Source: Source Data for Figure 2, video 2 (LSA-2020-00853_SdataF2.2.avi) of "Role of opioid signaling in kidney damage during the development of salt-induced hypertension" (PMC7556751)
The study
The authors use isolated rat and human glomeruli, cultured human podocytes and Dahl salt-sensitive rats to test how opioid receptor agonists affect podocyte calcium and kidney function.

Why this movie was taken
It is one of the source videos for the test of a kappa-opioid receptor agonist (BRL 52537, 100 µM) on cultured immortalized human podocytes, with or without calcium in the bath. The bath holds either 2 mM or 0 mM calcium; the file does not say which, so this is unsure. Cells are loaded with Fluo-4 AM (green, brighter when cytosolic calcium rises). Single panel, confocal time series, 113 frames; the methods give 4 s per frame for calcium imaging, so about 7.5 min. The agonist is added during the recording; the exact frame is not stated. No clock or scale bar is printed in the frames.

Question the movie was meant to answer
Does the calcium signal in the podocytes change when the agonist is applied in this bath, and if so when, in which cells and for how long?

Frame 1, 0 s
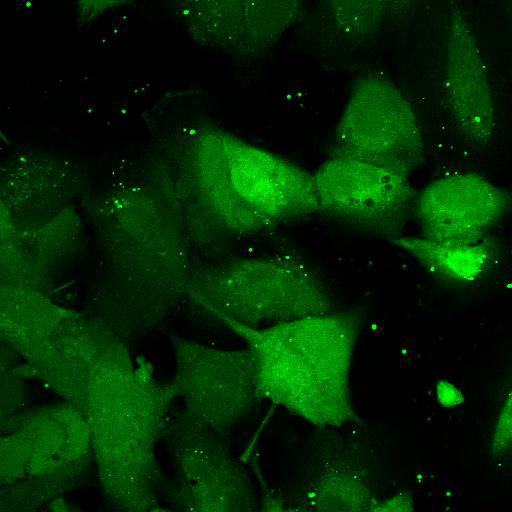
Podocytes wrap the glomerular capillaries, and their interlocking foot processes support the filtration barrier. In culture they flatten into broad cells with coarser extensions, as here, where a bright polygonal cell sends thin processes toward its neighbours. At rest, pumps in the plasma membrane and endoplasmic reticulum hold cytosolic calcium low. From other work, sustained calcium overload disturbs the actin cytoskeleton and injures podocytes.

BRL 52537 will test the kappa-opioid receptor, which classically couples to Gi/o. It could raise calcium through Gβγ, phospholipase C and IP3-driven store release, or by opening entry channels, with TRPC channels plausible candidates. A response in calcium-free bath would point to stores; loss of the response there would point to entry. Which bath this is remains unknown.

The cells are probably at baseline: Fluo-4 is moderate and fairly even within most of them, with no field-wide rise. Brightness differs several-fold between neighbours, but a single-wavelength dye also reports loading and cell thickness, so each cell must serve as its own reference. The compact, very bright cell and the small isolated bright body may be stressed or dying, and several cells hold dye-excluding vacuoles. Bright puncta are probably compartmentalised dye or debris, not calcium events.

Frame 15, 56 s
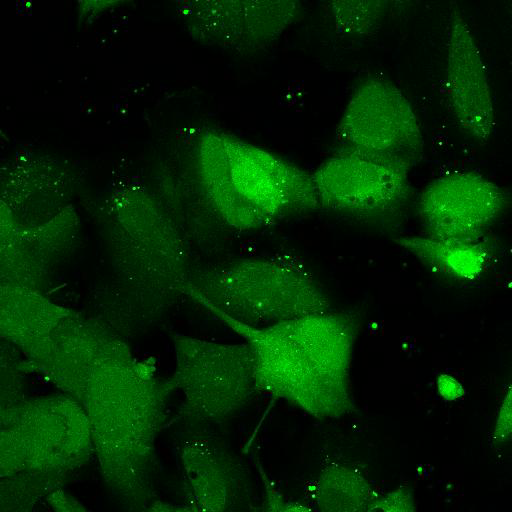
The podocytes still hold cytosolic calcium near their starting level: over these 56 s no cell shows a clear Fluo-4 transient, and no wave passes between neighbours. Resting leak and extrusion by calcium pumps are probably still in balance, which means either that the agonist has not yet arrived or that it has not yet produced a detectable response.

From about 36 s thin cell margins fade slightly, including the lower edge of the bright polygonal podocyte, while its long process toward the neighbouring cell sharpens. A slow focus drift explains both, so the process's gain is not good evidence for local calcium entry.

In the 56 s scan itself, the lower third of the culture jumps sideways as one block, by about 1.5% of the field width, with cells and loose puncta moving together. Podocytes cannot crawl that far at once, so something knocked the specimen or stage late in this scan. Adding agonist solution could do so, but the frames cannot prove it.

The compact bright cell and the isolated bright body stay bright throughout, which argues against a brief transient in either and leaves stress or heavy dye loading possible.

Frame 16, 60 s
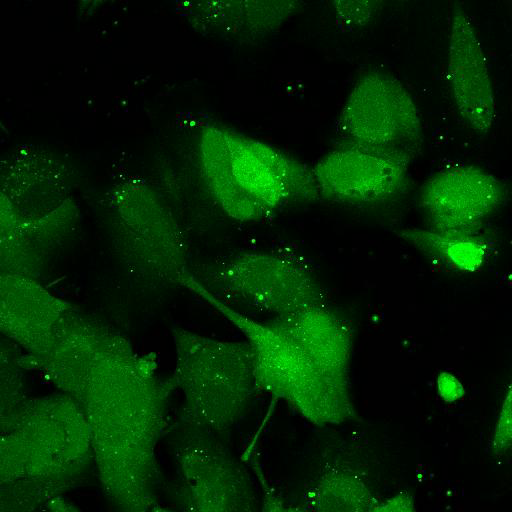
The podocytes show no clear calcium response in this 4 s step. No cell brightens throughout its cytoplasm and no rise passes between neighbours, so extrusion and resting leak probably remain close to balance.

The knock that began late in the previous scan is still in force. Most of the culture is now displaced as one block by about the same 1.5% of the field width, and only the last-scanned strip, low in the field, is back in its original place. The disturbance therefore lasted about one scan, near 4 s. Cells and loose puncta share it, so it is not podocyte crawling or contraction. It is a candidate time for agonist arrival, although the frames cannot prove this.

The optical section changes with it. The polygonal podocyte's body dims in patches, and the oblique dark line already faintly present at rest sharpens between the base of its long process and the rest of the body. This fits two overlapping cells, a slender one bearing the process and a broader sheet. Several cells show more puncta, which the changed section explains better than local calcium release.

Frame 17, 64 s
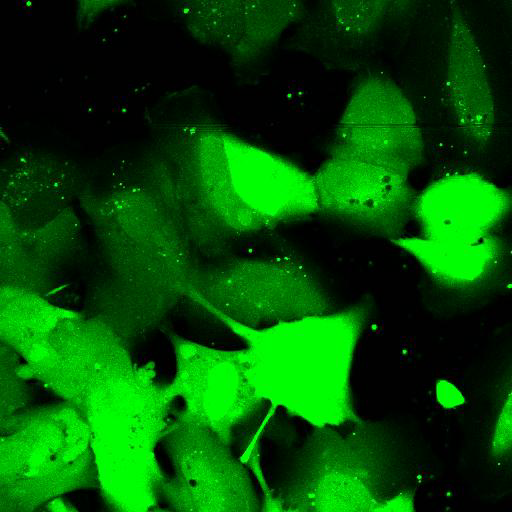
The podocytes have begun a strong calcium response. Within one 4 s step, Fluo-4 jumps to saturation in the polygonal podocyte, in one cell of an abutting pair and in the rounded cell, while the elongated podocyte brightens strongly. The angular neighbour of the polygonal cell also lights up, most of all in its oval nucleus, where calcium probably enters from the cytosol through nuclear pores. The culture is back in its original position, and movement or focus could not saturate one member of the abutting pair while its partner rises only by about half.

Coming directly after the knock at 56-60 s, the rise fits agonist arrival, though flow-evoked calcium signalling is possible. Store release, entry or both could supply it. The gain is slight in the first-scanned cells and grows toward the last-scanned ones, so much of the apparent order may be scan timing; the elongated cell's brighter lower end does not prove a wave.

The compact bright cell brightens throughout its body and tapered extension, so it probably still regulates calcium. The isolated bright body also brightens and looks larger, so it too is probably a living cell that takes part in the response.

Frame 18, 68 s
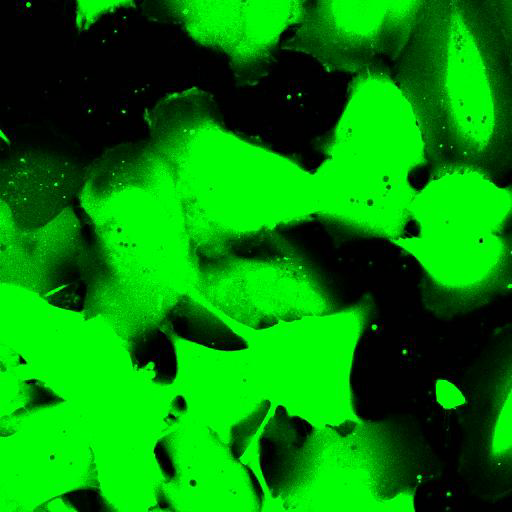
The calcium response has now recruited nearly the whole culture. The broad podocyte at the far end of the polygonal cell's long process and a lens-shaped cell, both modest at 64 s, reach near saturation in their bodies, as do the vacuole-bearing cell and most cells along the top. Loose puncta stay in place at similar brightness, so a focus shift cannot explain this rise.

Cells differ in latency by seconds. At 64 s one member of the abutting pair was saturated while its partner, crossed by the same scan lines, had risen only by about half; scan timing alone therefore cannot account for the lag, although different dye loads bring cells to saturation at different calcium levels. Uneven agonist arrival, receptor number or IP3 build-up could contribute, and ATP released by early responders is possible. No travelling front is resolved.

The punctate cell at far left brightens only weakly, and the cell below it is about halfway up, so recruitment is uneven. Thin margins now show, probably because calcium rises there too. Vacuoles still exclude dye. Saturation hides peak size, and rapid onset fits either store release or entry, leaving the bath unidentified.

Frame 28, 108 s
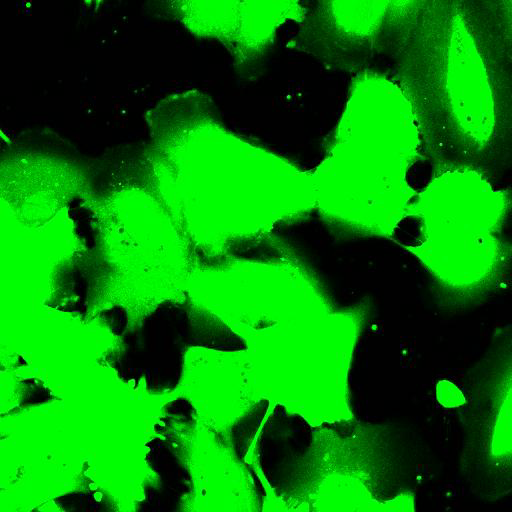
The podocytes pass their calcium peak, and many now pull apart. Recruitment finishes by 76 s, when the far-left punctate cell is clearly bright, so its weak signal at 68 s was partly lateness. The culture's total Fluo-4 is highest at 76 s and declines from 80 s. Most cell bodies stay saturated for over 30 s, but by 108 s the far-left punctate cell is falling, and the broad podocyte, the top cells and the edges of the polygonal cell's neighbour begin to dim, with vacuoles reappearing in the broad cell and the neighbour. Pumps are probably beginning to outpace calcium supply there, though thinning or dye loss could contribute.

From about 88 s, gaps widen between the elongated podocyte and its neighbours, three times faster after 88 s than before. Their margins become scalloped and spiky while loose puncta stay put, so this is retraction. Calcium–calmodulin activation of myosin probably drives it, with margins peeling between remaining adhesions; calcium-free bath could also weaken cadherin contacts. The long plateau suggests entry, but saturation prevents a firm choice of bath.

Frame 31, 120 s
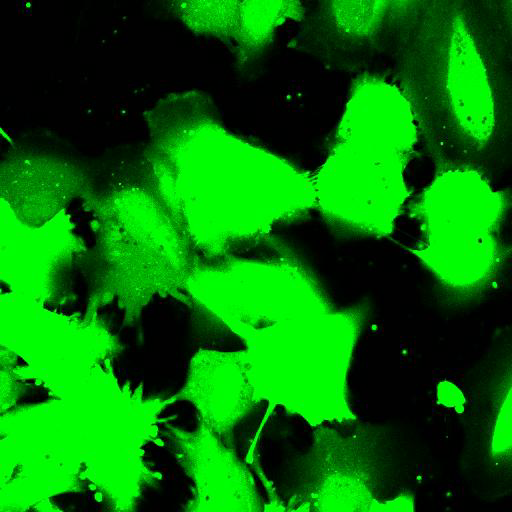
The podocytes are diverging: calcium is falling in one group while others stay saturated and keep retracting. Fluo-4 drops steadily in the broad podocyte, the cells along the top, the far-left punctate cell and the polygonal cell's neighbour, whose oval nucleus now stands out again. Loose puncta stay bright, so neither focus nor general bleaching explains this. Pumps are probably clearing calcium as store release wanes or entry channels close; either could happen, so the bath remains unidentified. The brighter nucleus may reflect slower clearance, greater thickness or dye behaviour there.

The elongated podocyte's gaps widen faster and its edge is drawn into longer spikes, probably retraction fibres held by remaining adhesions. From about 116 s, fine strands appear where the abutting pair parts from the vacuole-bearing cell, consistent with tension pulling on surviving contacts. The polygonal cell's lower process becomes thin and faint beyond a swollen point.

From 112 s a small bleb swells from the isolated body. This cell joined the calcium rise, so the bleb may come from calcium-driven cortical contraction; in other cells raised calcium accompanies blebbing [PMC9337749]. Injury is possible but not required.

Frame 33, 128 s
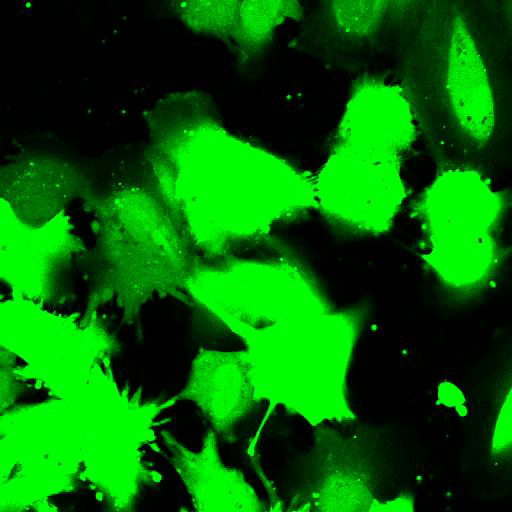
The podocytes keep losing contact with one another, and a cell whose calcium is already falling now retracts too. The spindle podocyte is still joined to the polygonal cell's neighbour by a narrowing bridge at 124 s. By 128 s the bridge has parted or nearly so, leaving the spindle cell's upper margin as a concave edge between pointed arms, probably held by surviving adhesions. Retraction is therefore not confined to saturated cells: myosin phosphorylation can outlast the calcium peak, or tension from neighbours may finish the break.

The saturated rounded cell also draws back from the vacuole-bearing cell, its connecting strand fading to a trace and its margin left beaded.

Calcium keeps falling in the broad podocyte, the top cells and the far-left punctate cell, and the lens-shaped cell now joins them, probably because extrusion and reuptake exceed supply. Saturation still hides any fall in the others. The isolated body's bleb enlarges and protrudes further. Rounded knobs also appear along the elongated podocyte's retracting edge, so raised cortical pressure is not unique to that body, although some knobs may be adhesion remnants.

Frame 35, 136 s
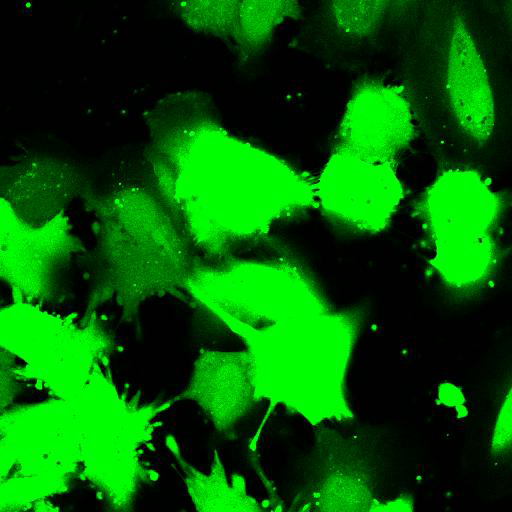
More podocytes now enter calcium recovery, and retraction reaches its fastest phase. The vacuole-bearing podocyte and the cell above it form a central pair: the upper cell starts to drop out of saturation by 136 s while its lower partner stays saturated, exposing a seam between them bridged by fine strands. The saturated cell above the elongated podocyte also begins to dim. These late falls suggest that cells differ in how long supply lasts or how fast they clear calcium.

In the polygonal cell's neighbour, nucleus and cytoplasm now fall together, the oval nucleus remaining about 1.2 times brighter although the two matched at rest. Fixed thickness would have shown at rest too, so slower nuclear clearance or a dye that reports high calcium more strongly inside the nucleus fits better.

The spindle podocyte recoils quickly: its upper margin drops, its arms narrow and one ends in a bulb, probably an adhesion tip released under tension. Its brightening may be cytoplasm gathering into a thicker body, so a new calcium rise is not established. Around the elongated podocyte and the rounded cell, edges withdraw, leaving beads that are probably remnants of retraction fibres.

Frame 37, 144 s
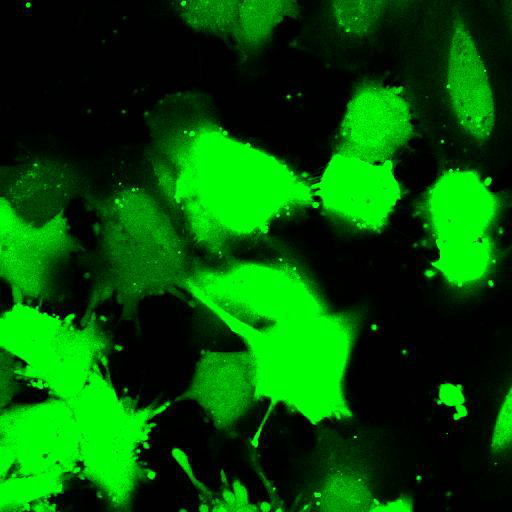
The podocytes are clearing calcium more widely, but their contacts keep failing. The upper cell of the central pair and the cell above the elongated podocyte dim further. At lower left, two cells that had merged in saturation now show a seam, as the left one begins to fall. Extrusion and reuptake probably now exceed calcium supply in these cells, while most of the polygonal podocyte and the central pair's lower cell remain saturated, so recovery is staggered.

The spindle podocyte retracts fastest. Its upper body drops at each step, and by 144 s only rounded finger-like lobes and a thin arm with a bulbous tip remain in view. Actomyosin tension is probably hauling the body back while a few adhesions hold out, although blebbing could contribute to the lobes. Its body has also left the field, so its calcium can no longer be followed.

The strand from the elongated podocyte toward the polygonal cell's neighbour thins to near-interruption. The rounded cell at right narrows slightly at its lower half. The bath remains unidentified.

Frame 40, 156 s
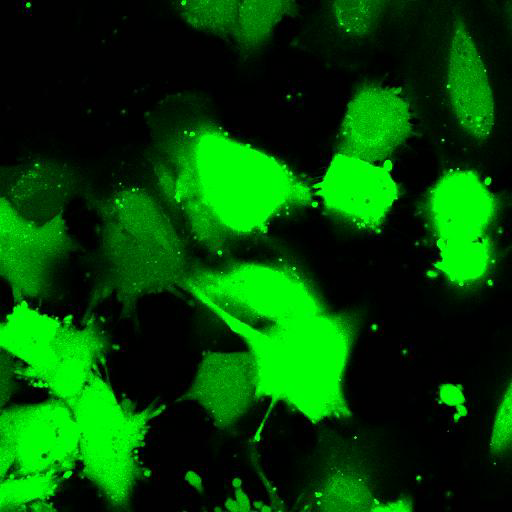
The podocytes extend their staggered calcium recovery to the saturated cluster at lower left, while contraction continues to break contacts. What I called one cell above the elongated podocyte is probably two: one half stays saturated behind a sharp boundary while the other dims around an oval bright region, probably its nucleus. The lower-left cell dims at its periphery first, and the elongated podocyte begins to lose saturation. Thin cytoplasm may simply drop below saturation first, but slower nuclear clearance would also fit. In the polygonal cell's neighbour, the oval nucleus now fades almost to the level of its cytoplasm, as both fall.

The elongated podocyte's strand to the polygonal cell's neighbour parts by 152 s and its tip draws back slightly, as expected when a fibre under tension releases. The spindle cell's bulb-tipped arm shortens quickly toward the body. The abutting pair has a smaller saturated core by 156 s, leaving dimmer margins; rounding, falling calcium or both could explain this.

The central pair's lower cell stays saturated and a protrusion rounds into a bleb-like knob, perhaps from raised cortical pressure.

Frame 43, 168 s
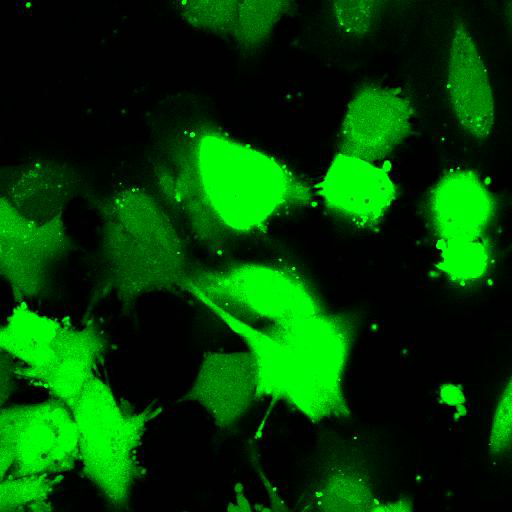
The podocytes carry calcium recovery further into the lower-left cluster, while retraction slows in most of the field. The lower-left cell's saturated area shrinks to its centre, exposing dark vacuoles around a brighter, probably nuclear region. Its saturated neighbour above also begins to fall, softening the sharp boundary between the two halves, and the elongated podocyte dims enough to reveal vacuoles. Extrusion and reuptake are probably gaining here too.

In the abutting pair, the saturated core shrinks while the beads along its edge hardly move and the surrounding thin cytoplasm fades. This favours falling calcium over rounding, although dye loss remains possible. The central pair's lower cell and much of the polygonal podocyte stay saturated, so any decline there is hidden.

The spindle cell's bulb-tipped arm leaves view between 160 and 164 s and its lobes keep sinking, consistent with continued recoil. The elongated podocyte's spikes shorten only slightly, suggesting that remaining adhesions now resist much of the tension.

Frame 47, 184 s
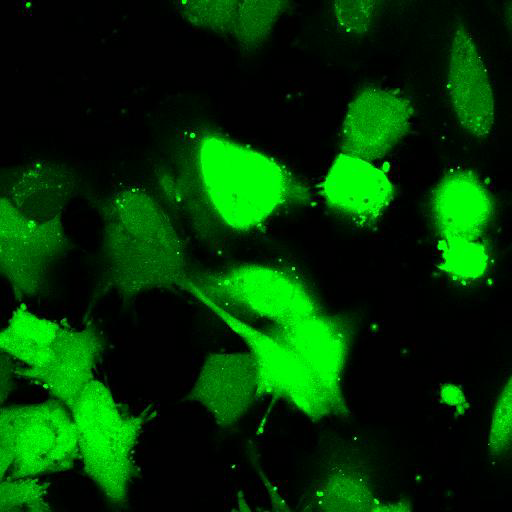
The podocytes are in broad calcium recovery, with no second rise in any cell, and even the most persistent responders are starting to join. The lower-left cluster is now coming out of saturation as a whole. Its vacuolated cell dims in both nucleus and cytoplasm, and the contrast between them shrinks, as expected if nuclear calcium clears later. Just above, the two adjoining halves both dim yet keep a sharp boundary, which supports two cells and argues against strong coupling between them.

From about 176 s, the dark oblique line across the polygonal body, visible at rest and hidden while the body was saturated, reappears between the slender process-bearing part and the broader sheet. Falling calcium is probably unmasking the same border, which fits overlapping cells better than a nucleus. The abutting pair and the central pair's lower cell remain mostly saturated but draw in slightly at their edges.

The spindle cell's lobes keep sinking from view. Elsewhere retraction has slowed to well under half its peak rate but has not stopped, and spikes still span the gaps. Contacts do not re-form, so shape recovery lags calcium clearance.

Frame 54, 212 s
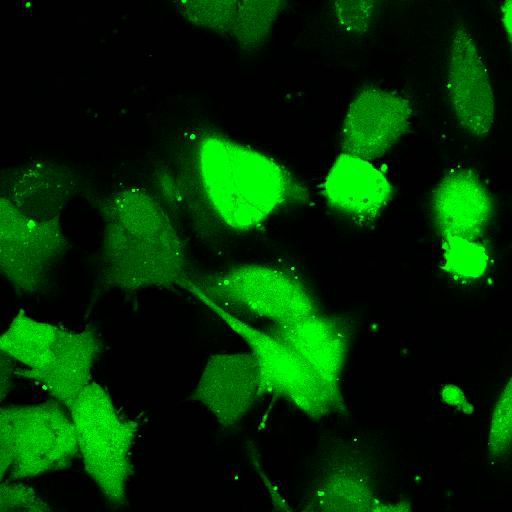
The podocytes are clearing calcium in the cells where saturation had hidden any fall. The polygonal podocyte's body leaves saturation and its oblique border sharpens into a narrow line, strengthening the case for two overlapping cells. The abutting pair also starts to unmask, and by 204-212 s the dark line seen between its members at rest is visible again, with a second fine line that could be a surface fold. The rounded cell dims too, while the compact cell below it and the central pair's lower cell stay mostly saturated.

One exception appears: a cell at the upper right edge jumps about fivefold between 188 and 192 s and holds that level to 212 s. The brightened area appears within one scan and then barely changes, so a cell sliding into view is unlikely. The same corner had joined the first rise and fallen to a low level by about 150 s, so this is probably a second calcium rise, though the cell's body lies outside the field. The nearby lens-shaped cell does not follow, so it does not visibly spread.

The elongated podocyte's spikes shorten, and the isolated body's lobes resolve into one main rounded bleb as it dims. Gaps keep widening, and the bath is still unidentified.

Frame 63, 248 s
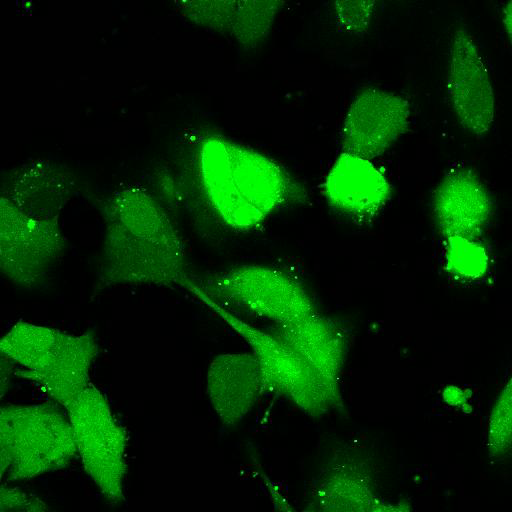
The podocytes keep clearing calcium, but their remaining anchors still give way, even in cells whose Fluo-4 is already low. The angular neighbour against the polygonal podocyte's flank keeps its pointed outer corner to 216 s, blunts it by 224 s and is nearly smooth there by 232 s. Release of a corner adhesion under residual cortical tension would explain this quick change without a new calcium rise. The elongated podocyte's spikes withdraw and its free edge pulls inward and smooths, so the gaps go on widening at a slow, steady rate.

The polygonal podocyte dims steadily, and a dark line clearly divides the abutting pair as it did at rest. The central pair's lower cell and the compact cell below the rounded cell remain saturated. The upper-right edge cell falls from about 224 s and is half down by 240 s, so its second rise was transient, lasting under a minute.

The isolated body now carries several blebs: a new one buds beside the first from about 224 s and others follow. Repeated budding fits a weakened or contracting cortex, with injury possible.

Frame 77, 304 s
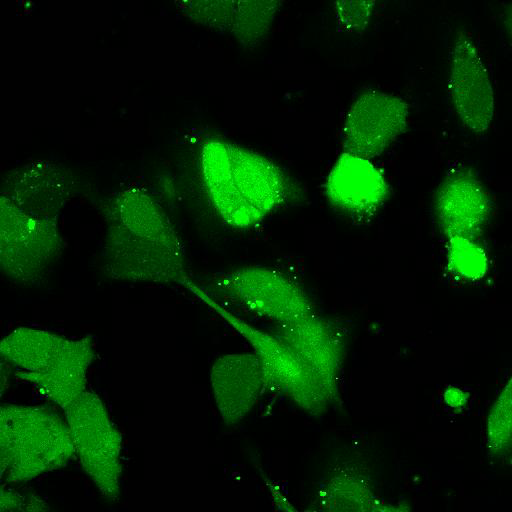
The podocytes settle toward very different Fluo-4 levels. The broad, lens-shaped, top and far-left punctate cells are near or approaching their starting brightness, the polygonal podocyte is already below its own, and the rounded cell and the vacuolated lower-left cell level off well above theirs. Contracted cells are thicker, so their higher signal need not mean raised calcium. The abutting pair clears from about 264 s. Its dark border and unequal brightness were present at rest and only one member saturated at 64 s, so these are two cells, not one binucleate cell. Rounded bodies at its lower pole stay bright and are probably thick lobes or blebs.

The lower-left cluster dims further and its two adjoining halves nearly match, so their earlier contrast reflected recovery timing more than dye loading. These cells still draw in and the polygonal cell's neighbour loses its lower corner spike, so residual tension persists after calcium falls.

The central pair's lower cell stays saturated, suggesting slow clearance or a thick, heavily loaded body. The compact cell also stays saturated, but its core began near the recording ceiling, so this says little about its calcium. The isolated body's side blebs largely disappear by 296 s, through reabsorption, detachment or loss of focus.

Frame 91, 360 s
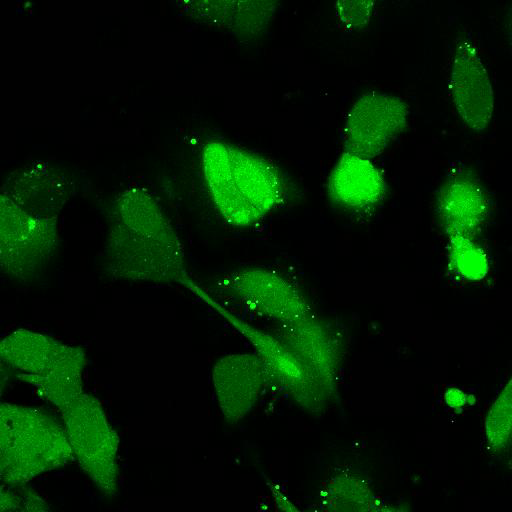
The podocytes continue slow calcium clearance with no new rise, and one of the last holdouts now joins. The central pair's lower cell loses saturation from its margin inward, clearly by 340-360 s, while its outline narrows only slightly. Clearance there is delayed rather than failed, perhaps exaggerated by heavy dye loading or thickness. The compact cell below the rounded cell keeps a saturated core, which was close to the recording ceiling before any response, while its upper part dims.

As the polygonal podocyte's cytoplasm fades, a sharp oval stays bright at the base of its long process. This is probably the nucleus of the slender cell that bears the process, and it supports overlapping cells in that body, although some dye may also be leaving the cytoplasm.

Residual tension still reshapes the lower-left cluster: its upper cell loses its pointed outer corner by 360 s, and nearby edges draw in slightly. Gaps remain open. The isolated body shows small rounded buds again by 352-360 s, consistent with renewed blebbing or a focus shift.

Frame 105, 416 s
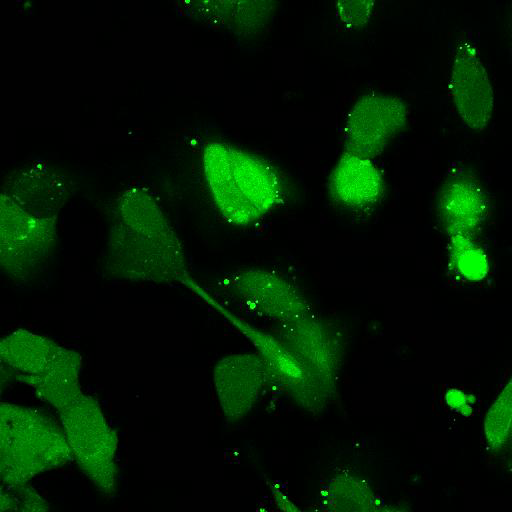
The podocytes are in the slow tail of recovery: Fluo-4 slips only slightly in most cells, and none shows a new rise. The central pair's lower cell still falls most clearly, its saturated centre giving way to an even, moderately bright signal by 408-416 s that remains above its starting level. The polygonal podocyte fades a little while the oval, probably nuclear, region at the base of its process stays prominent. A lag in nuclear clearance should have shrunk that contrast by now, so thickness or dye retained in the nucleus probably contributes.

The compact cell below the rounded cell keeps a bright core, now rounder and sharply set off from its dimmer upper part. Its Fluo-4 is drifting down toward the level it had before the response, so heavy dye loading or a thick body explains it at least as well as persistent calcium overload. The isolated body's buds enlarge, favouring renewed blebbing over a focus shift.

Residual tension draws the lower-left cluster's free edge inward only slightly, and the polygonal cell's long process holds. Gaps stay open, and the bath remains unidentified.

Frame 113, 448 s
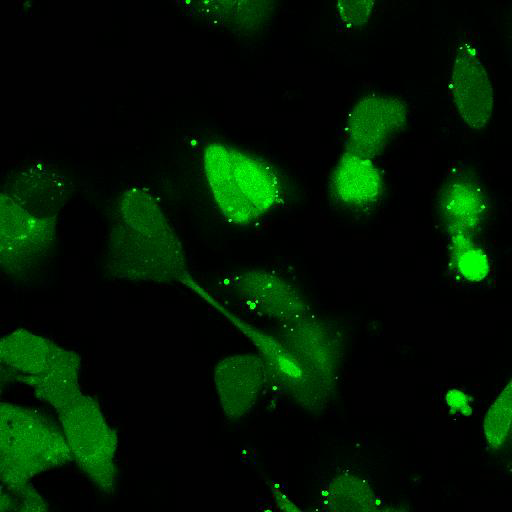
The podocytes end the recording close to a steady state, but not all at their starting level. The broad, lens-shaped, top and far-left punctate cells, and the upper cell of the central pair, are mostly back near where they began. The central pair's lower cell, the rounded cell, one member of the abutting pair and the vacuolated lower-left cell end about 1.4-1.7 times brighter than at 0 s, while the polygonal podocyte ends at about half. Raised calcium, thicker contracted bodies and dye loss cannot be separated with one dye. No cell rises again in this interval although nothing shows that the agonist was removed; receptor desensitisation, emptied stores or closed entry channels could each explain that silence.

Retraction has almost stopped: the polygonal cell's long process holds and the gaps stay open, so lost contacts outlast the calcium signal. The compact cell's bright core is near its own starting level. The isolated body becomes more lobed, consistent with continued blebbing.

Overall, this culture gave one nearly synchronous rise starting at 64 s, with clearance staggered over minutes and one further transient at 192 s in a single edge cell. Without a marked addition time, a flow control or a known bath, neither kappa-receptor activation nor the calcium source is proven.

